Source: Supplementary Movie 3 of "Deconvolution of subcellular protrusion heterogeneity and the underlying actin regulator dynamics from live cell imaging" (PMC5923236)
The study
The authors film the leading edges of migrating PtK1 epithelial cells, measure edge velocity in small windows (about 500 by 500 nm) along the edge, and use unsupervised machine learning to sort local protrusion events into classes. They also test how actin regulators and drugs relate to these classes.

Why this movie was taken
It is a representative cell from the Arp2/3 inhibition experiment, treated with 50 µM CK666 (Arp2/3 inhibitor) for an hour before imaging; the paired control uses the inactive compound CK689. The grey signal is CellMask Deep Red, a plasma membrane stain. Coloured boxes on the edge are computed overlays, not fluorescence: they mark the class of each window's velocity pattern after protrusion onset (blue, Cluster I; cyan, II-1; yellow, II-2; red, II-3; magenta, III). Single panel, spinning disk confocal, one frame every 5 s, printed clock 0 to 990 s. Scale bar 20 µm.

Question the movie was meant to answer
How does the cell edge move when Arp2/3 is inhibited, and which protrusion classes appear along it?

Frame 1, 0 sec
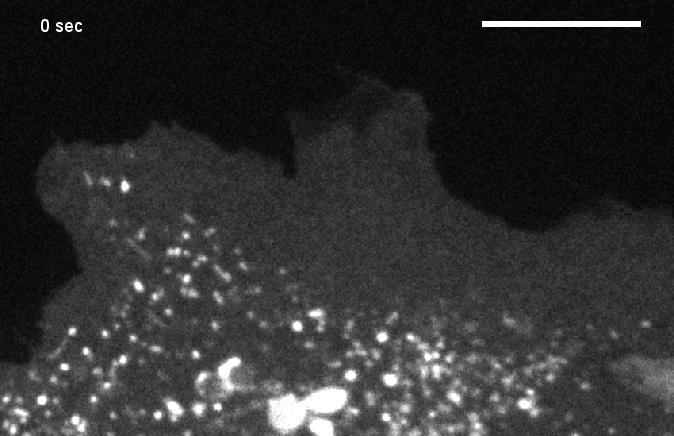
A PtK1 epithelial cell is spreading a thin, adherent sheet over bare substrate, and its free edge is the machine under study. Normally, Arp2/3 nucleates branched actin just under the membrane; filament growth pushes the edge out, while formins and VASP elongate unbranched filaments. Membrane tension, retrograde flow and myosin II contraction oppose that push, so each stretch of edge alternates between protrusion and retraction. CK666 holds Arp2/3 in its inactive state, so after an hour of treatment the movie asks what motion remains and which velocity patterns follow each protrusion onset.

The cell has not lost its sheet under the drug: CellMask shows a broad, flat, nearly featureless margin, many micrometres deep. Its outline is uneven, with a squarish lobe beside a sharp cleft, concave flanks and small spikes. The lobe's dimmer, ragged rim is probably a thinner veil or membrane partly lifted off the substrate. Bright puncta and short tubules concentrate in the deeper cytoplasm, most likely endosomes carrying internalised dye, though some reach far into the left-hand lobe. One frame cannot show whether any stretch is advancing or withdrawing, nor whether this shape is due to CK666, and no window carries a class yet.

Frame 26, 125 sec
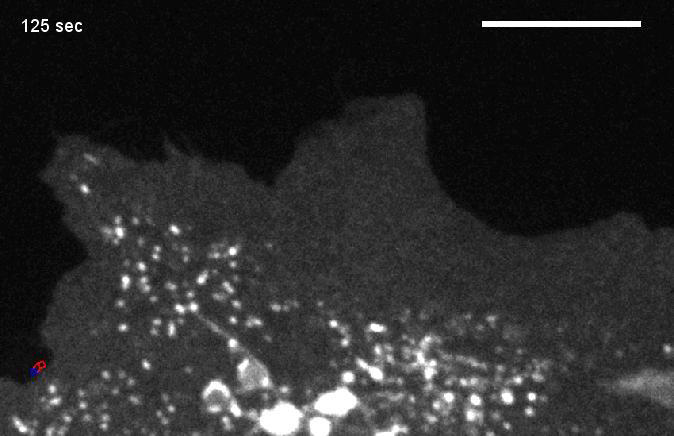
The margin is mostly withdrawing over these two minutes, so contraction and tension are winning over actin assembly; the visible cell area falls by about 4%. On the central lobe, the dim veil's cleft side draws in by about 70 s and the wall beside it slumps by 110 s, leaving a smooth slope. Along the lobe's top, a strip at about half the sheet's brightness remains at 125 s. That fits thin or partly detached membrane. The left lobe narrows to a point as its rounded flank and upper edge pull in by 2-3 µm, while fine spikes stay behind, probably retraction fibres pinned by adhesions. Myosin II and retrograde flow are the likely drivers, but this cell alone cannot credit CK666 with the imbalance.

Below the lower-left notch, the margin withdraws 2-3 µm until about 90-120 s and then starts to return. The first classified windows appear there, Cluster I at 70 s and II-3 at 80 s, near this turn, as expected if windows are labelled from protrusion onset. Neighbouring windows thus differ in velocity pattern.

Inside, a large membrane-bounded compartment is drawn into a teardrop with a tubule about 7 µm long, probably pulled by motors along a microtubule. Branched actin normally helps cut endosomal tubules (PMC3380866), so inhibition might prolong it.

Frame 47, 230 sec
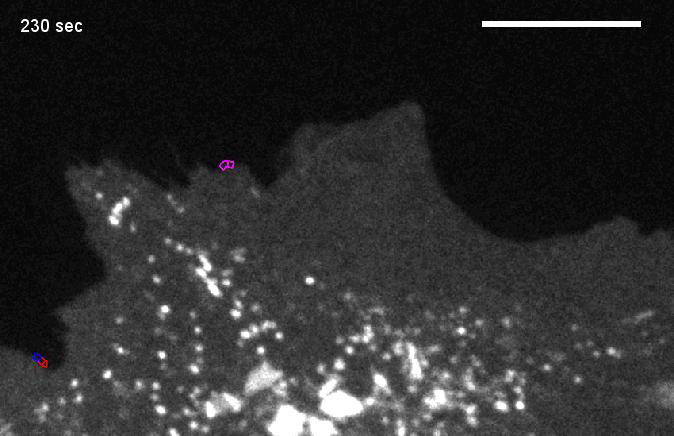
The cell's edge is working locally: one stretch protrudes while most others withdraw, so Arp2/3 inhibition has not abolished protrusion. Below the lower-left notch, the margin beside the Cluster I and II-3 windows continues its turn from withdrawal and advances about 3.5-4 µm, roughly 2 µm per minute. The left lobe's tip and flank keep retracting by up to 5 µm. On the central lobe, the dim strip along the top is lost between 140 and 195 s and the top sinks about 2.5 µm to a pointed corner, perhaps held by an adhesion. Its cleft side does the opposite: sheet spreads up to about 2 µm into the cleft by 165-195 s, after which its rim dims to about half brightness. This may be a brief lamellipodium whose rim thins or lifts.

Cluster III windows appear by 180 s on a small bulge between the lobes, though its net advance is slight. The study links this accelerating class to coordinated Arp2/3 and VASP; here, residual Arp2/3 or VASP- and formin-driven elongation could supply the push.

The teardrop's long tubule is gone by 130 s, and other tubules come and go, weakening my suggestion that CK666 prolongs them. Rapid endosome rearrangement suggests microtubule transport continues.

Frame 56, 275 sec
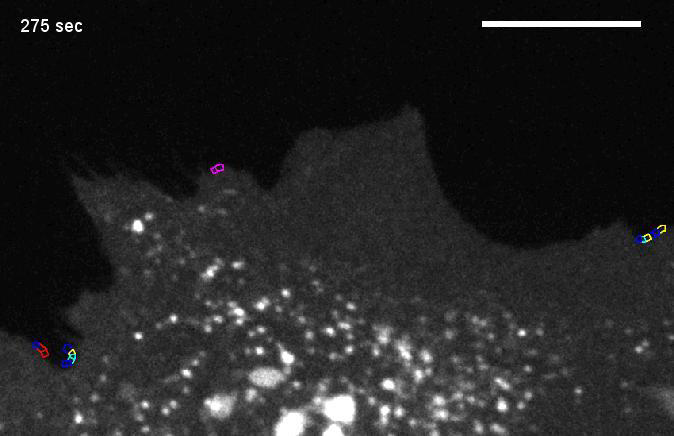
The edge starts new local protrusion episodes while the left lobe keeps collapsing, so protrusion onset remains possible with Arp2/3 inhibited but stays scattered. From 240 s, windows on the notch's inner wall and along the far-right margin join the analysis, gaining Clusters I, II-1 and II-2. Periodic patterns thus sit beside fluctuating ones within micrometres, suggesting that actin assembly and opposing forces are balanced very locally. The notch's lower-left margin gains about 2 µm, but its inner wall draws back about 1 µm and the far-right margin also withdraws slightly. Cluster III persists on the small bulge, which barely moves or even recedes, so the label should not be read as sustained expansion.

The left lobe withdraws by 1-2 µm, most along its upper edge, leaving bristling spikes that still look like retraction fibres. The dim rim on the central lobe's cleft side withdraws, leaving a uniform sheet with a sharper outline, so it did not become a large new protrusion.

Inside, endosomes cluster and scatter within seconds, and an angular compartment rounds up, perhaps because motor pulling has eased.

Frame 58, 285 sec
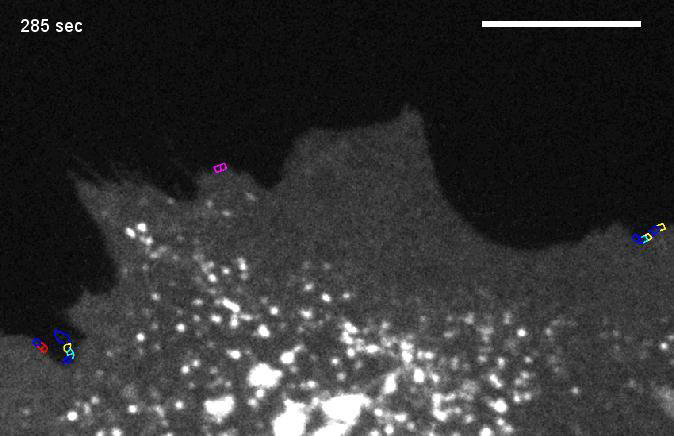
The cell edge is almost at a standstill over these ten seconds: the central lobe, the pinned left tip and the far-right margin keep their outlines. Actin assembly and opposing forces are therefore nearly balanced at this timescale, or adhesions are holding the edge. The left flank and the notch's lower margin shift by about half a micrometre at most, too little to call new retraction or protrusion. The class labels do not change, and Cluster III persists on the small bulge without clear advance. The whole image, including the background, brightens at 285 s, so this is not membrane addition.

Endosomes remain far more mobile than the edge. In the left lobe, one bright spot resolves into several neighbouring puncta, either a cluster dispersing or a compartment dividing. Deeper in, a small endosome extends a narrow neck toward the large oval compartment at 280 s, then lies apart from it at 285 s with its tail pointing away. This suggests a brief contact or tether, but the frames cannot show whether membrane or cargo was exchanged.

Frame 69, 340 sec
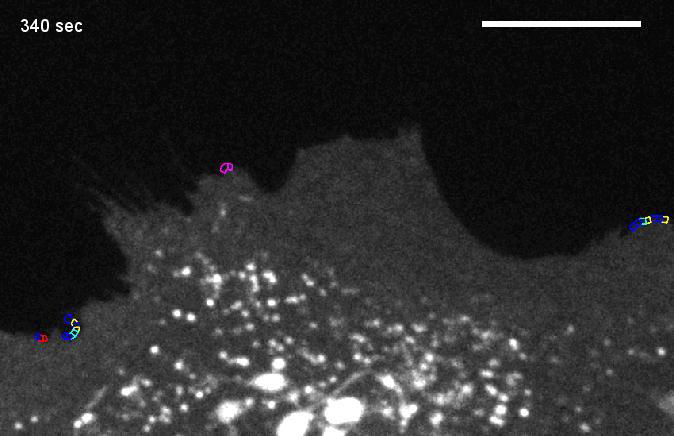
The cell is redistributing its edge rather than advancing: the left lobe collapses quickly while two recessed stretches fill in. The lobe's tip retreats about 4 µm and sheds a comb of long fibres anchored where the margin stood, which strengthens the retraction-fibre reading; adhesions probably keep holding membrane as contraction pulls the sheet back. The central lobe's top also sinks: both ends come down 1.5-2.5 µm, while its middle drops only about 0.5 µm and is left as a low peak. Its right corner is therefore no longer holding its height, although it still stands proud.

By contrast, the lower-left notch nearly closes by about 325 s as its margin pushes forward 3-4 µm, and the far-right indentation fills by about 2 µm while the neighbouring bump recedes. These advancing stretches carry mixed Clusters I, II-1 and II-2, with II-3 beside the notch, so net advance is not confined to one class. Cluster III's bulge merely holds its place as its neighbours withdraw.

Endosomes clear from the collapsing lobe, while transient chains and tubules form deeper in, including a long straight one by the large compartment at 340 s, probably following microtubules.

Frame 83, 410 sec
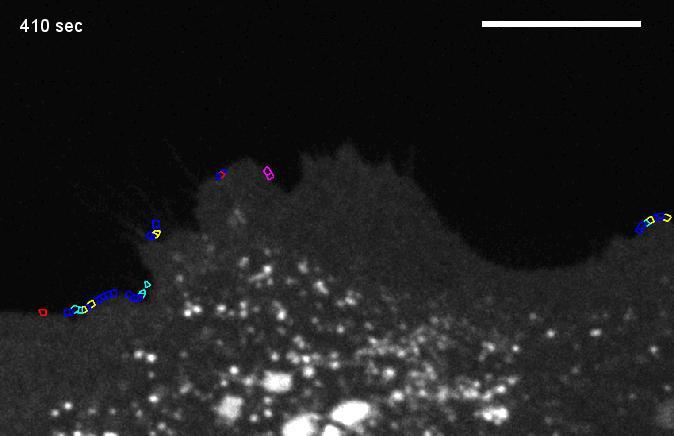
The cell is now protruding on two fronts while its pinned projections give way. At the lower left, the margin beside the closed notch advances about 2.5 µm. Classified windows multiply along it from 350 s, reaching the retreating lobe's base by about 385 s. This apparent sideways spread of protrusion onset is mostly Cluster I, with II-1 and II-2 among them; residual Arp2/3 or formin- and VASP-driven elongation could supply the push.

The small bulge also pushes out, rising about 1 µm and bulging roughly 2 µm toward the cleft. There, Cluster III finally coincides with clear advance, updating my earlier view that it merely held its place. Cluster I and then II-3 appear on its other shoulder.

Meanwhile the central lobe's corner slips back 5-6 µm at a steady 5 µm per minute, leaving a fine fibre, so its adhesion is probably yielding gradually rather than snapping. The left lobe's tip withdraws about 6 µm, even though it carries Cluster I and II-2 windows, so those labels do not mark net advance. Endosomes retreat with it.

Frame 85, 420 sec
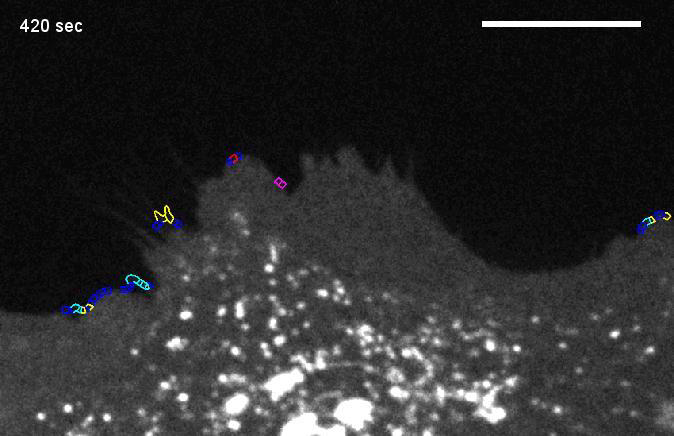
The cell keeps feeding the small bulge and the lower-left margin while the central lobe's top slackens between its anchors. In ten seconds the bulge's cleft-facing flank pushes out about half a micrometre, carrying its Cluster III windows into the narrowing cleft, so this class again coincides with advance. The lower-left margin creeps up by a similar amount against the left lobe's base under Clusters I and II-1. Between the central lobe's spikes the sheet sinks by roughly half a micrometre while the spike tips barely move, so the spikes sharpen by withdrawal around probable adhesions, not by filopodial growth. II-2 windows at the left lobe, and some II-1 outlines at its base, are stretched over faint fibres; they may partly reflect edge tracking, so I would not read them as protrusion.

Inside, the large squarish compartment is drawn into a slanted, branched shape by 415-420 s, beside a fine curved tubule several micrometres long. Nearby endosomes line up toward the bulge. Motor pulling along microtubules probably explains both, though neither membrane delivery nor fusion is visible.

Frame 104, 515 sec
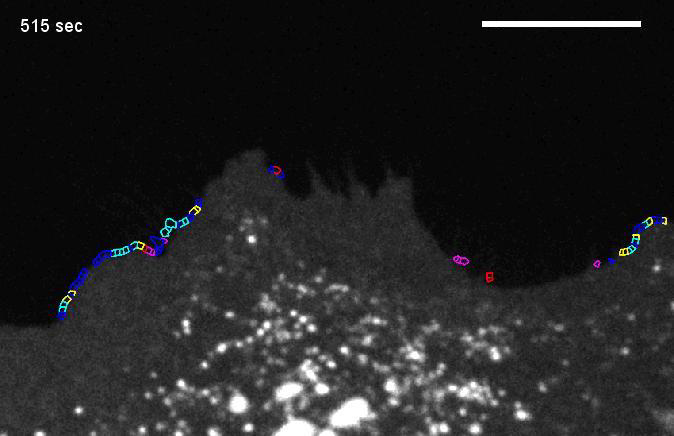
The cell concentrates protrusion at the lower left while most other free edge gives way, and the two now balance: the visible area stops shrinking at about 490 s, after losing some 23% since the start. The lower-left margin advances 4-5 µm in two bursts, before 450 s and after 490 s, with a pause between, reducing the step at the collapsed left lobe's base. Clusters I, II-1 and II-2 dominate there; II-3 and III windows lie near the junction, partly stretched over fibres. Formin- and VASP-driven elongation or residual Arp2/3 activity could sustain it.

The central lobe loses roughly 3-4 µm of sheet between its thin spikes and nearly 3 µm along its right flank, again consistent with contraction around adhesions. The bay beyond withdraws about 2 µm, yet Cluster III and II-3 windows appear on its slope from 490-500 s; any push has not yet produced net advance. The bulge's cleft-facing flank gains about another micrometre, while its Cluster I and II-3 windows slide down from the crest to where Cluster III had been.

Deeper in, a large compartment trails tubules up to about 9 µm long from 440 to 470 s. That keeps open the idea that tubule cutting is slow under CK666, although no control shows it.

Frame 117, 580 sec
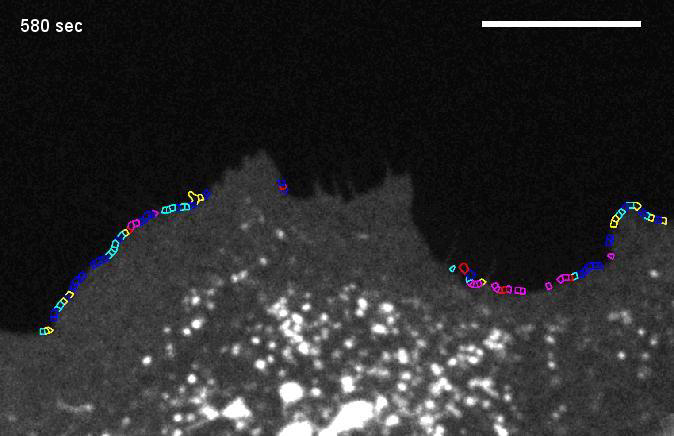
The cell now pushes out on two separate fronts, one on each side of the slackening central lobe. At the lower left, the step at the collapsed lobe's base fills by about 4 µm, mostly between 535 and 570 s, leaving a smooth, convex margin. The stretch just below hardly moves, so growth has shifted into the recess. The far-right margin bulges about 3 µm into the bay with Clusters I, II-1 and II-2 along it. Local formin- or VASP-driven elongation, or residual Arp2/3, could supply both pushes.

In the bay between, the left slope still withdraws 1-2 µm, leaving fine fibres, but the floor nearly halts after about 550 s. Cluster III and II-3 windows multiply there without clear advance. Perhaps assembly has just begun to balance contraction, early in slowly accelerating episodes.

The central lobe's spikes shorten while its right corner holds, so its fibres are probably losing their anchorage one by one.

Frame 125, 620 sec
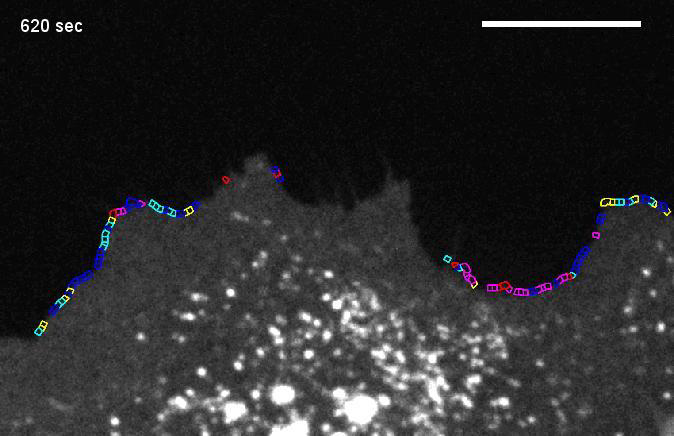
The cell opens a new protrusion within its lower-left front, so actin-driven pushing can still start abruptly under CK666. A shoulder juts out about 2-3 µm, mostly between 585 and 595 s, then slows, while the margin on its lobe-facing side sinks about 1 µm. The once-smooth front is now stepped. II-3 and III windows sit on the shoulder beside I and II-1; Cluster III again accompanies advance here, although the burst stalls quickly. Residual Arp2/3 or formin- and VASP-driven elongation could supply it.

The far-right front widens into the bay by about 2 µm, carrying Clusters I, II-1 and II-2 and a lone III window. The bay floor still holds position as III windows fill in, so assembly and contraction remain near balance there. The central lobe's sheet sinks roughly another micrometre between its spikes.

Deeper in, endosomes gather into a beaded chain at 605 s, then a slanting band by 620 s, probably along microtubules, while the elongated large compartment rounds up, as if pulling had eased.

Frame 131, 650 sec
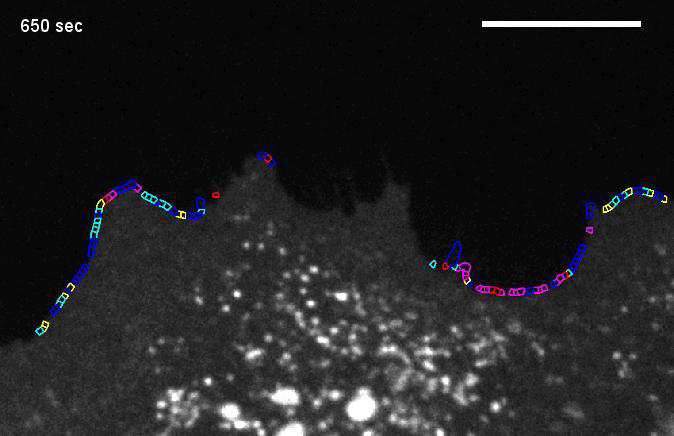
The lower-left shoulder is pushing again, so the burst I described as stalling had only paused; actin assembly there outlasts a single pulse under CK666. Its crest rises about 3 µm at a fairly steady 6 µm per minute, and its left flank moves out about 1.5 µm, with II-3, I and III windows near the crest and mainly II-1 and I below. Formins and VASP, or residual Arp2/3, probably sustain it. Only a short way along, the central lobe's left slope gives way by up to 1 µm, so neighbouring stretches have opposite balances of push and pull.

The far-right front advances about another 1-1.5 µm, though its corner rounds down. Across the bay, the left slope slips by only about half a micrometre and the Cluster III-rich floor holds, still without the acceleration I suggested. Some Cluster I outlines trace fine fibres there, so they may not mark protruding sheet.

Endosomes in the slanting band gather into a compact body by 630 s that persists through 650 s as its neighbours disperse, suggesting tight clustering or fusion. The whole image dims at 650 s, so lower brightness does not mean membrane loss.

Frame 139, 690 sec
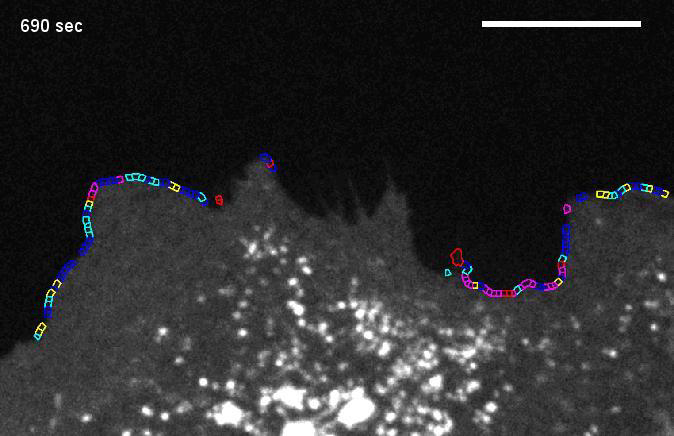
The cell widens both protruding fronts sideways, so actin assembly that survives CK666 keeps moving into neighbouring recesses. At the lower left, the dip between the shoulder and the central lobe fills steadily by about 3 µm while the crest barely rises, turning the peaked shoulder into a broad, flat-topped front. Clusters II-1, I and II-2 line this filling stretch, while III and II-3 stay near the shoulder's outer corner. Formins and VASP, or residual Arp2/3, could supply the push.

The far-right front advances about 3 µm into the bay, squaring off the corner that had rounded down. On the bay floor, a Cluster III-rich stretch raises a small bump of roughly 1 µm by 685-690 s, tentatively its first net advance after long near balance.

The central lobe's sheet sinks another 1-2 µm between its spikes, and its left slope still gives way. Endosomes gather beneath its left peak by 675 s; by 685-690 s a fine tubule and then a beaded line link that region with deeper cytoplasm, probably marking a microtubule route, although no delivery to the edge is visible.

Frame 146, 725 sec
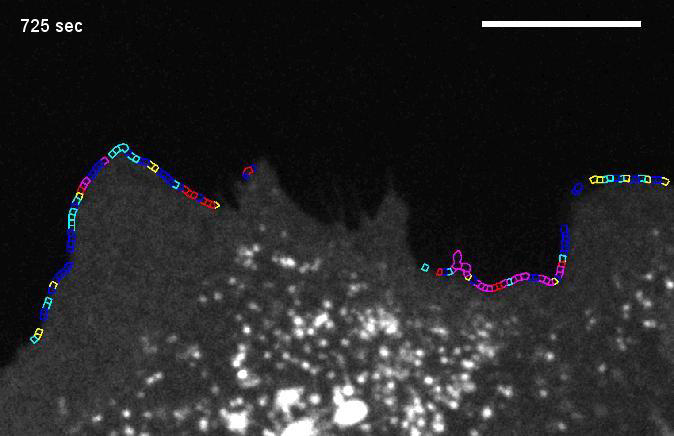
The lower-left front turns from sideways filling to outward growth, and it speeds up. Its crest advances about 4 µm, roughly 1.5 µm over the first 20 s and the rest after 710 s, while its outer flank moves out about 2 µm. The stretch facing the central lobe stays put, so the flat top sharpens into a peak. Cluster II-1 and I windows line the crest, with III and II-3 on the outer flank, so the fastest push does not belong to III alone. II-3 also appears on the stalled stretch. Formins and VASP, or residual Arp2/3, could be speeding filament elongation locally.

The far-right front also changes direction: its bay-facing wall nearly stops while its top rises 1-1.5 µm. The Cluster III-rich bay floor gains less than a micrometre, only weakly supporting its first advance; III outlines on its left side follow fine fibres. The central lobe nearly holds.

Endosomes below the left peak gather beside a second group, then both loosen, with no visible delivery to the edge.

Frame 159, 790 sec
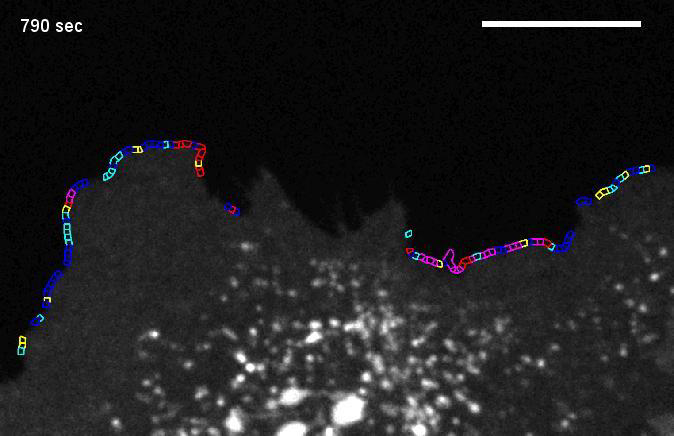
The lower-left protrusion now travels sideways toward the central lobe. Its lobe-facing slope fills by up to about 6 µm and steepens into a wall. The sheet just behind the former crest sinks 1.5-2.5 µm, though the crest itself drops less than 1 µm. Cluster II-3 windows ride this advancing face. Assembly is probably switching on ahead of the peak as contraction takes over behind it; bulges that travel laterally along the leading edge are known from many cell types (PMC3914813), and here formins and VASP, or residual Arp2/3, may supply the push.

The Cluster III-rich bay floor finally advances clearly, gaining about 4 µm along its middle and right stretches, mostly after 735 s. This firms up the advance I called weakly supported, and the delayed push fits an accelerating class, though II-3, I and II windows share it. The far-right corner meanwhile sinks about 1.5 µm as the margin beyond it rises 1-2 µm.

The central lobe loses about 1.5 µm of sheet and its right spike shortens by about 3 µm, probably as anchorage fails. Endosomes largely clear from beneath its top.

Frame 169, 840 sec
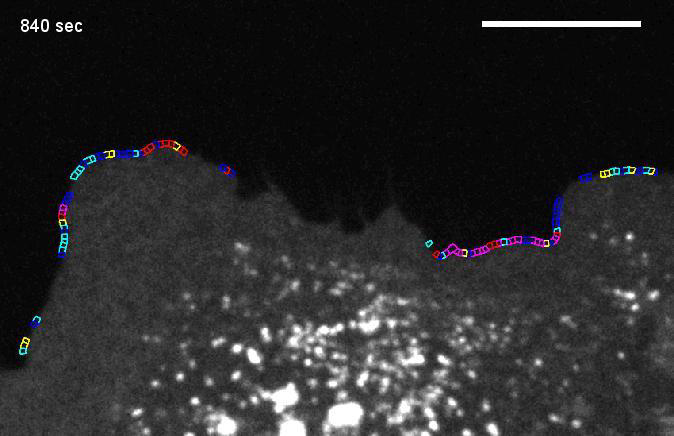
The cell now fills its recesses faster than it extends its crests, and the edge smooths out. The lower-left front's leading corner rounds down by 1-2 µm, while the cleft ahead of it fills upward by about 5 µm, mostly after 805 s, so the sideways protrusion largely bridges to the central lobe's left peak. Its few I and II-3 windows ride up with the fill. Behind the crest, the dip beside the old shoulder refills by 2-3 µm under II-1 and I. Withdrawal there was therefore brief, a local switch between assembly and contraction rather than a lasting retraction wake.

The far-right corner also rebounds: its wall pushes 2-3 µm into the bay with Cluster I, and its shoulder rises about 3 µm. The Cluster III-rich floor gains 1-3 µm toward its left end but nearly stops on the right, so its advance is slowing unevenly.

The central lobe's left peak and slope still sink 1.5-2 µm, while its bay-facing flank spreads outward. Formins, VASP or residual Arp2/3 could supply these pushes. Endosomes form a slanting beaded band beneath the lobe, with no visible delivery to the edge.

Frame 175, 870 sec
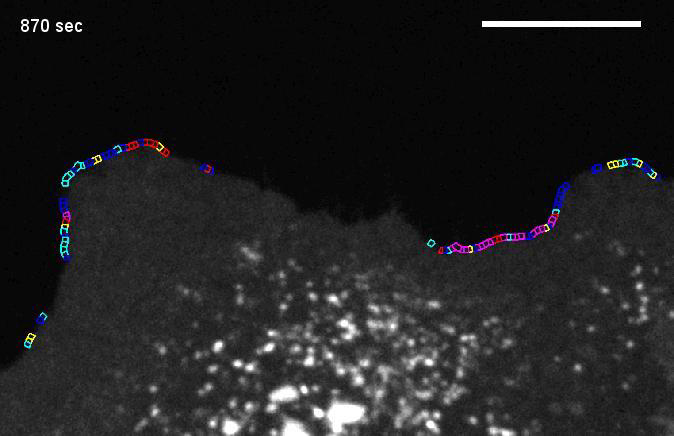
The cell finishes closing the cleft beside the central lobe and begins smoothing the lobe itself. The notch fills by about 2 µm, losing its sharp outline by 850 s, and the lobe's left slope and the hollow between its spikes rise by roughly 1 µm. The left peak and right spike sink slightly, so this is redistribution, with local assembly probably filling gaps as anchorage weakens.

The lower-left crest now shifts back about 2.5 µm, away from the lobe: its lobe-facing side sinks about 1 µm while the old shoulder side rises as much and the outer corner pushes out. The II-3 windows move with it. Sideways travel is therefore reversible, favouring a shifting local balance of assembly and contraction over a one-way wave.

The bay's right end, which I described as nearly stopped, resumes advancing by about 1.5 µm with Cluster III windows, rounding the corner, and the far-right crest domes up about 1 µm. Residual Arp2/3, formins or VASP could supply these pushes. The endosome band disperses, though a small cluster persists behind the filled cleft.

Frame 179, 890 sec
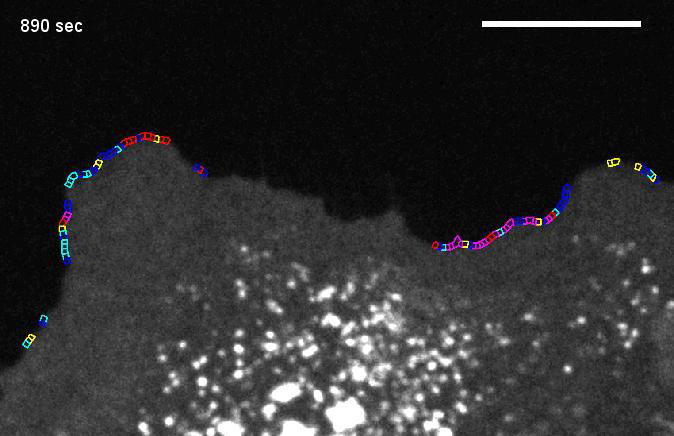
The cell shifts its local pushing again: the lower-left crest regains ground toward the central lobe, supporting reversible sideways travel. Its lobe-facing end rises about 1.5 µm, with II-3 windows riding up, while the old shoulder sinks roughly 1 µm under I and II-1, undoing the gain just described. Bulges that wander along the edge in either direction are one of the edge patterns described in other motile cells (PMC3914813). The slope beyond dips slightly, so this push does not simply spread along the margin.

The sheet over the filled cleft extends sideways across the lobe's hollow, adding about 2 µm of height and ending in a sharp step beside the still-standing right spike. Formin- and VASP-driven elongation or residual Arp2/3 could supply it. It carries no class, but hardly any window has joined the analysis anywhere since about 755 s, so a missing label here does not mean that protrusion is missing. The bay's right half advances up to 2 µm, mainly under Cluster III and I, while the wall beside it gives way slightly.

The small endosome cluster behind the cleft loosens, then a slanting tubule or beaded line appears at 885 s and breaks into short pieces by 890 s, probably reflecting microtubule transport. Overall brightening at 890 s is not membrane gain.

